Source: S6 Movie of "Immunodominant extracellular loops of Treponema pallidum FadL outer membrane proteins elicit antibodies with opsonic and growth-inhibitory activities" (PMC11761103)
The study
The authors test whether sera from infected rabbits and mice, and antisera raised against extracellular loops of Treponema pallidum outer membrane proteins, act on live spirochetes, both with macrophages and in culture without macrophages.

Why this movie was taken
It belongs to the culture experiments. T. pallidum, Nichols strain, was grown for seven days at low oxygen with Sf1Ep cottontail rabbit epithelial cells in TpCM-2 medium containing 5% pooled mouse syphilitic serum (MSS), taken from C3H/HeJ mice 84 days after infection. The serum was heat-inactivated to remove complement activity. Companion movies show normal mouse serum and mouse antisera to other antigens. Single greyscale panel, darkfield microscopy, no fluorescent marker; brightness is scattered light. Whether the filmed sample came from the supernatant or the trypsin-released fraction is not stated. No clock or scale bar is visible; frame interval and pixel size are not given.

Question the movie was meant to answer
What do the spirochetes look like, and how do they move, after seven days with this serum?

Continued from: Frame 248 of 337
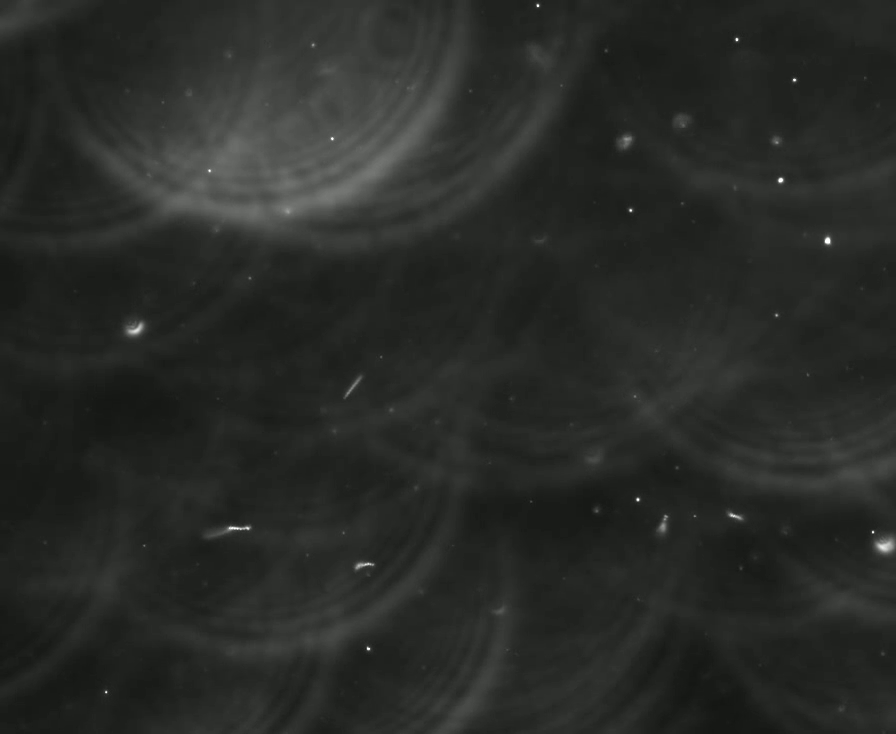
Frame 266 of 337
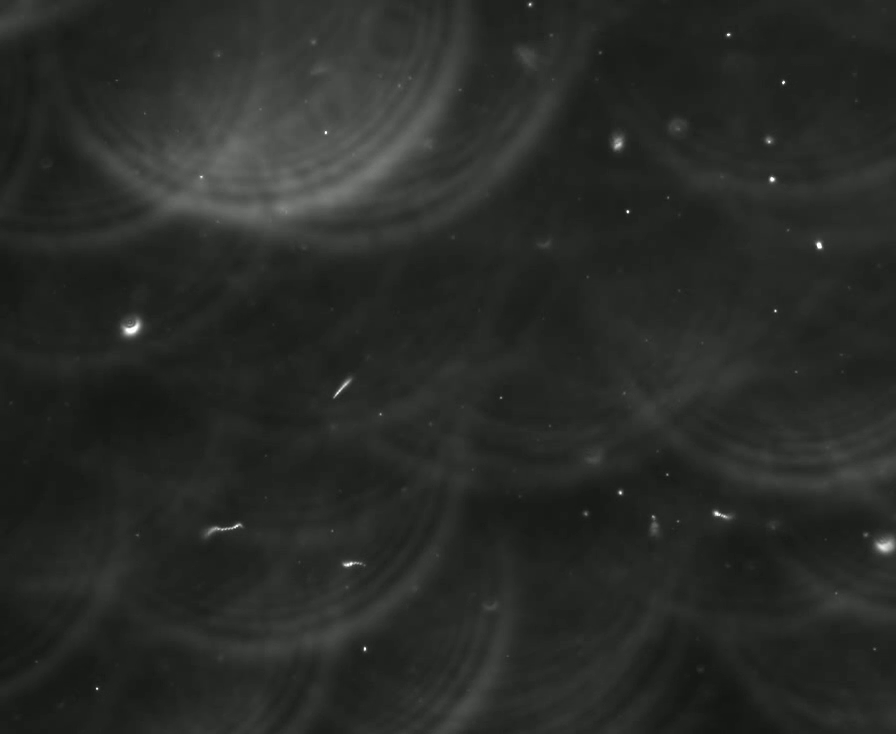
The long treponeme completes its third turn, reaching its arch about 75 frames after the last one. The earlier turns took roughly 89 and 84 frames, so it is turning somewhat faster. Its sharp tip lifts, then the blurred down-drift half comes back toward focus and ends in a downward hook, the same steps that closed the previous turns. Its end-to-end span shortens by about a tenth while the down-drift end scarcely moves, so bending or tilt explains this better than swimming. Three turns in one direction make flagellar drive much likelier than thermal motion.

The short treponeme nearest it goes from arch to compact rod, then reopens with a thin beaded tail. The farther one looks short and thick, probably still tilted, and keeps swapping its curve about every eight frames. The straight neighbour swings only slightly, and its flicker again comes with helical bands running one way.

The round body shows concentric rings around a central spot, supporting defocus and leaving its identity open. Drift still dominates, with no clear swimming.

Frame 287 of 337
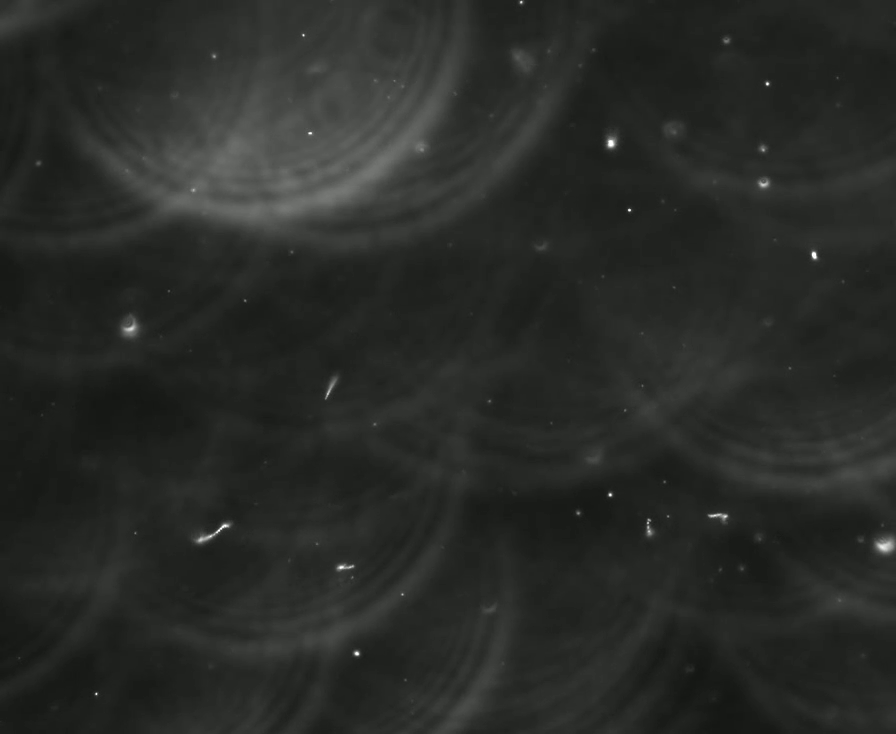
The long treponeme enters a fourth turn. Its arch passes through a nearly straight, bright-ended outline near frame 280, then begins to form the mirrored S, with both ends levelling around a steeper middle, and its whole axis tips more steeply. This is the route each earlier turn took, so the curve goes round rather than back and forth.

The straight neighbour also turns steeper without bending. Its lower end stays sharp while the upper end widens and dims, so the rod probably slopes through the focal plane, which makes its apparent length a minimum. The short treponeme nearest the long one condenses, extends with visible beading, then shortens again. The farther one shows clear helical turns while foreshortened, then hooks at one end.

Beside that last cell, the cross-banded form present since the start sharpens at one end into a short row of dots that stay in line. These are probably the helical turns of a fifth treponeme whose tip has tilted into focus, though a chain of particles is possible. All these treponemes still drift with the particles; none clearly swims.

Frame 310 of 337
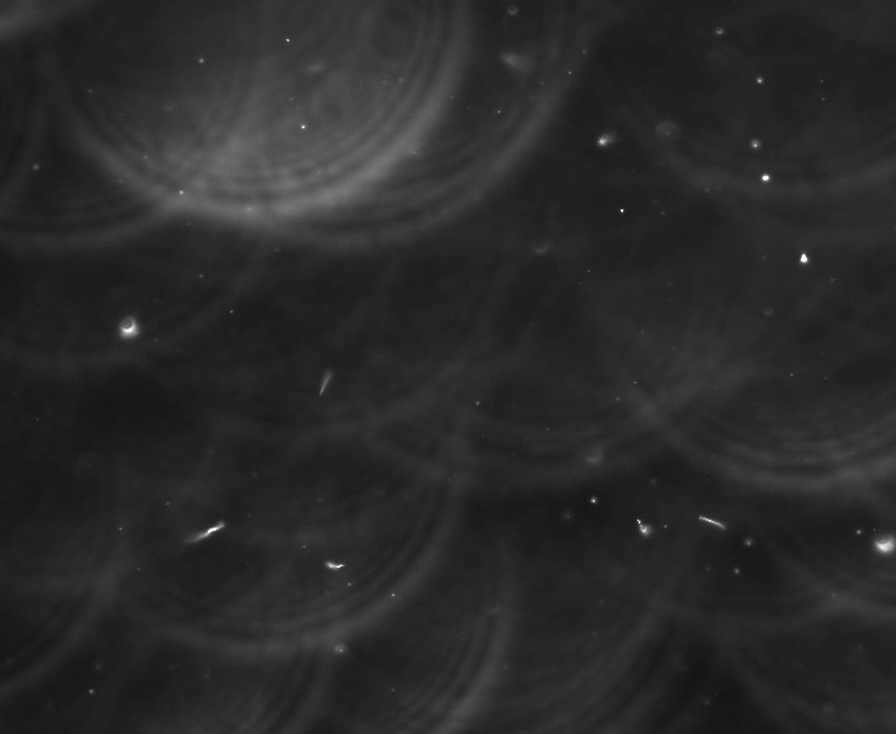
The fifth probable treponeme declares itself more clearly. Its dots stay aligned as they drift and tilt together, then one end brightens and blurs while the other remains a thin beaded tip. Independent particles would probably separate, so helical turns on one tilted cell are the better explanation, though a small chain of debris is possible.

The long treponeme completes its mirrored S, then flattens to nearly straight, its middle bright and its down-drift half blurred, the view that came before the arch in every earlier turn. The farther short treponeme regains its full length and swaps cup and arch more than twice, about every eight or nine frames, while the one nearest the long cell condenses, thins, then forms a small cup. The straight neighbour stays rigid but fades, probably by leaving focus.

A bright short form upstream changes from compact to two-lobed to oblong without opening into a helix, leaving a coiled treponeme, cluster or debris possible. All five probable treponemes still drift with the particles; none clearly swims.

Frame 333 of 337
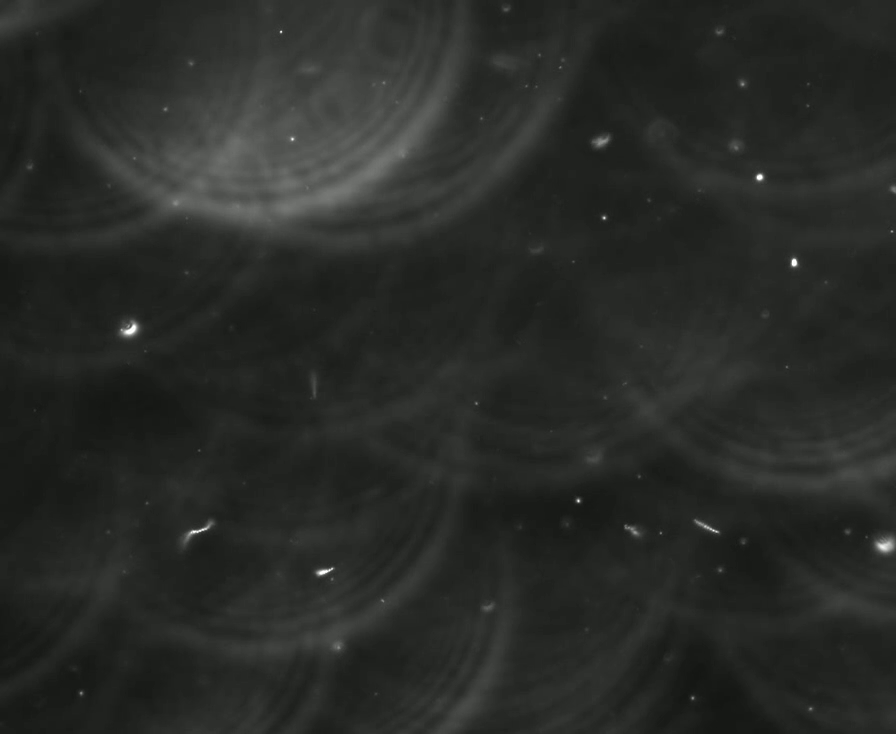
The long treponeme completes its fourth turn, reaching its arch again about 70 frames after the last, with a level middle and steeper ends. The blurred down-drift half regains some sharpness only near its bend; its outer part stays out of focus. Turns of about 89, 84, 75 and 70 frames, all in the same order, describe a cell that rolls one way and slightly faster with time. Thermal motion should not hold one direction for four turns, and this gentle drift shears the fluid too slowly to roll it, so working flagella are the best explanation.

The fifth probable treponeme spreads from a bright-ended form into a thin wavy line, strengthening its identity. The farther short treponeme continues to swap arch and cup, while the one nearest the long cell thins, then gathers into a bright spindle with a tail. The straight neighbour swings upright, stiff and faint.

The round body stays put as its crescent changes, perhaps attached to the glass, its identity still open.

After seven days with syphilitic serum, these treponemes remain helical and flexible, and at least some still turn, but they only drift. Whether antibodies limited their number or swimming requires the normal-serum control.

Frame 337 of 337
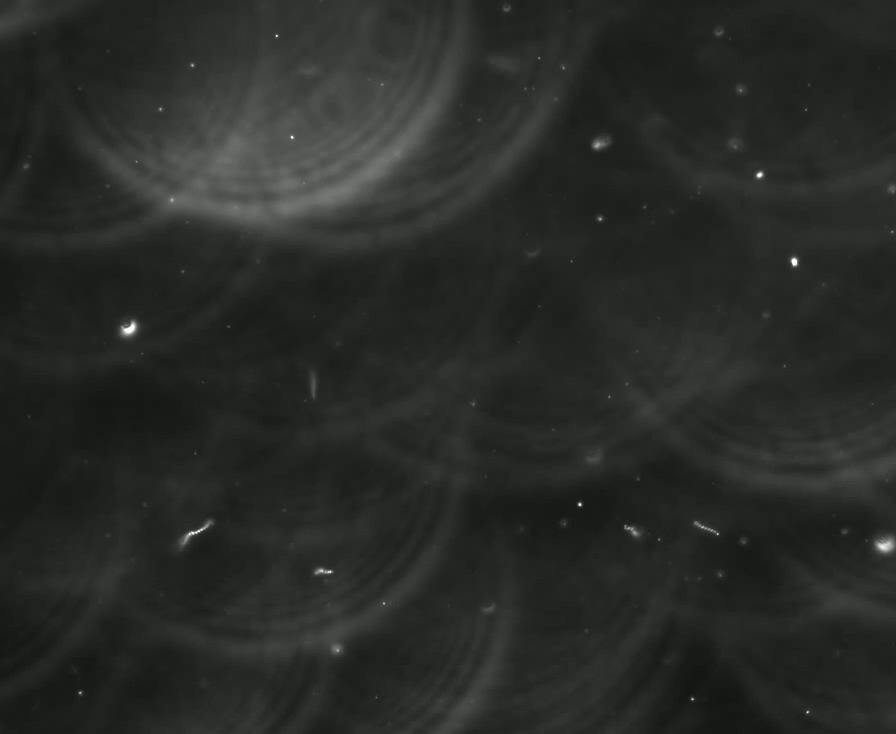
The long treponeme starts to leave its arch within these last few frames. The sharp half, which had an upturned tip, straightens toward one even slope with its helical turns clearly beaded, while the down-drift end still angles downward and its outer part stays blurred. The arch gave way after each earlier turn too, so this is probably the start of a fifth, though four frames are too few to show which way it goes.

The short treponeme nearest it loosens from a bright spindle into a short beaded rod, so its compact form was again reversible. The farther short one goes from straight through a shallow cup to nearly straight with clear beading, half of its usual cycle. The straight neighbour stays stiff, upright and faint.

None gains ground on the nearby particles. The movie ends with helical, flexible treponemes, some of them turning on the spot, that do not clearly swim. Turning implies that those cells still have energy for their flagella, but whether the serum antibodies reduced motility or growth needs comparison with normal serum.

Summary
*Treponema pallidum* is built for movement: in spirochetes, flagella rotating beneath the outer membrane make the whole cell body turn (PMC8609358). Here five probable treponemes, after seven days with heat-inactivated syphilitic serum, stay single, helical and flexible. At least two, the long cell and the straight neighbour, turn steadily in place, but none clearly swims. No clock is shown, so times are frames. Between frames 1 and 337, four of them travel the same way by similar amounts, about two and a half lengths of the long cell, and the fifth rather less. Their speed matches that of the small particles, as expected of flow.

The long treponeme rolls one way about four times. Each turn runs from an arch (near frames 14, 103, 187, 262 and 331) through a straight view with its down-drift end bright, a mirrored S (near 57, 152, 230 and 294), and a straight view with that half blurred. The turns shorten from about 89 to 70 frames. The farther short treponeme swaps cup and arch throughout, about every 12 frames at first and every 8 or 9 later. The short one nearest the long cell repeats about every 14 frames until near 160, then is mostly compact. The straight neighbour does not bend, but helical bands run along it in one direction, so it spins too. The fifth is a compact, cross-banded form from frame 1 that opens into a wavy line after 310.

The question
The movie answers it largely. These treponemes are mostly thin, evenly beaded helices, clearest in frames 1, 83 and 266. None is seen rounding up and large clumps are absent, although tangles are common in cultures without such serum (PMC6020297). Compact forms can reopen, so they mostly reflect tilting or folding. Their movement is rolling about the long axis with bending and slow swinging, best shown by the long cell in frames 14, 57, 103 and 152, with shared drift and no clear swimming. Such turning about the long axis was already noted when the organism was first described (PMC6020297). Four one-way turns are not expected from thermal motion, and the drift is too gentle to roll the cells, so flagella probably still work.

Darkfield at this resolution cannot show whether the outer membrane is intact. In the normal-mouse-serum companion, cells also bend, reverse their curve and drift, and its field holds about a dozen treponemes. One field of each is not a count, so neither the sparse cells nor the absent swimming can be assigned to antibodies.

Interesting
1. Cells in one field turn at very different rates: the long one once in 70 to 89 frames, the farther short one probably once in 8 or 9. Confidence is high for the rhythms and for the long cell's one direction, but moderate that the short cell's cycle is a full roll. A long, widely curved body meets more drag, and an undivided pair could carry competing flagellar sets; both are guesses. Faster three-dimensional imaging of many cells against length would test the first, and cryo-electron tomography the second.

2. Turning gives no headway. The straight neighbour's helical bands run one way for most of the movie, yet it keeps pace with the particles. Its corkscrew may slip in thin medium, or the two ends may push against each other. Confidence is high for spin without clear headway, low for the cause. Filming in a more viscous medium, alongside killed cells, would separate slipping from weak drive and confirm that the spin is active.

3. The round body drifts slowly, then nearly stops after frame 266 while treponemes drift on. It may have touched and stuck to the glass. Confidence is moderate for slowing, low for identity: host vesicle, debris or rounded treponeme. Staining for treponemal proteins and host membrane would separate these.

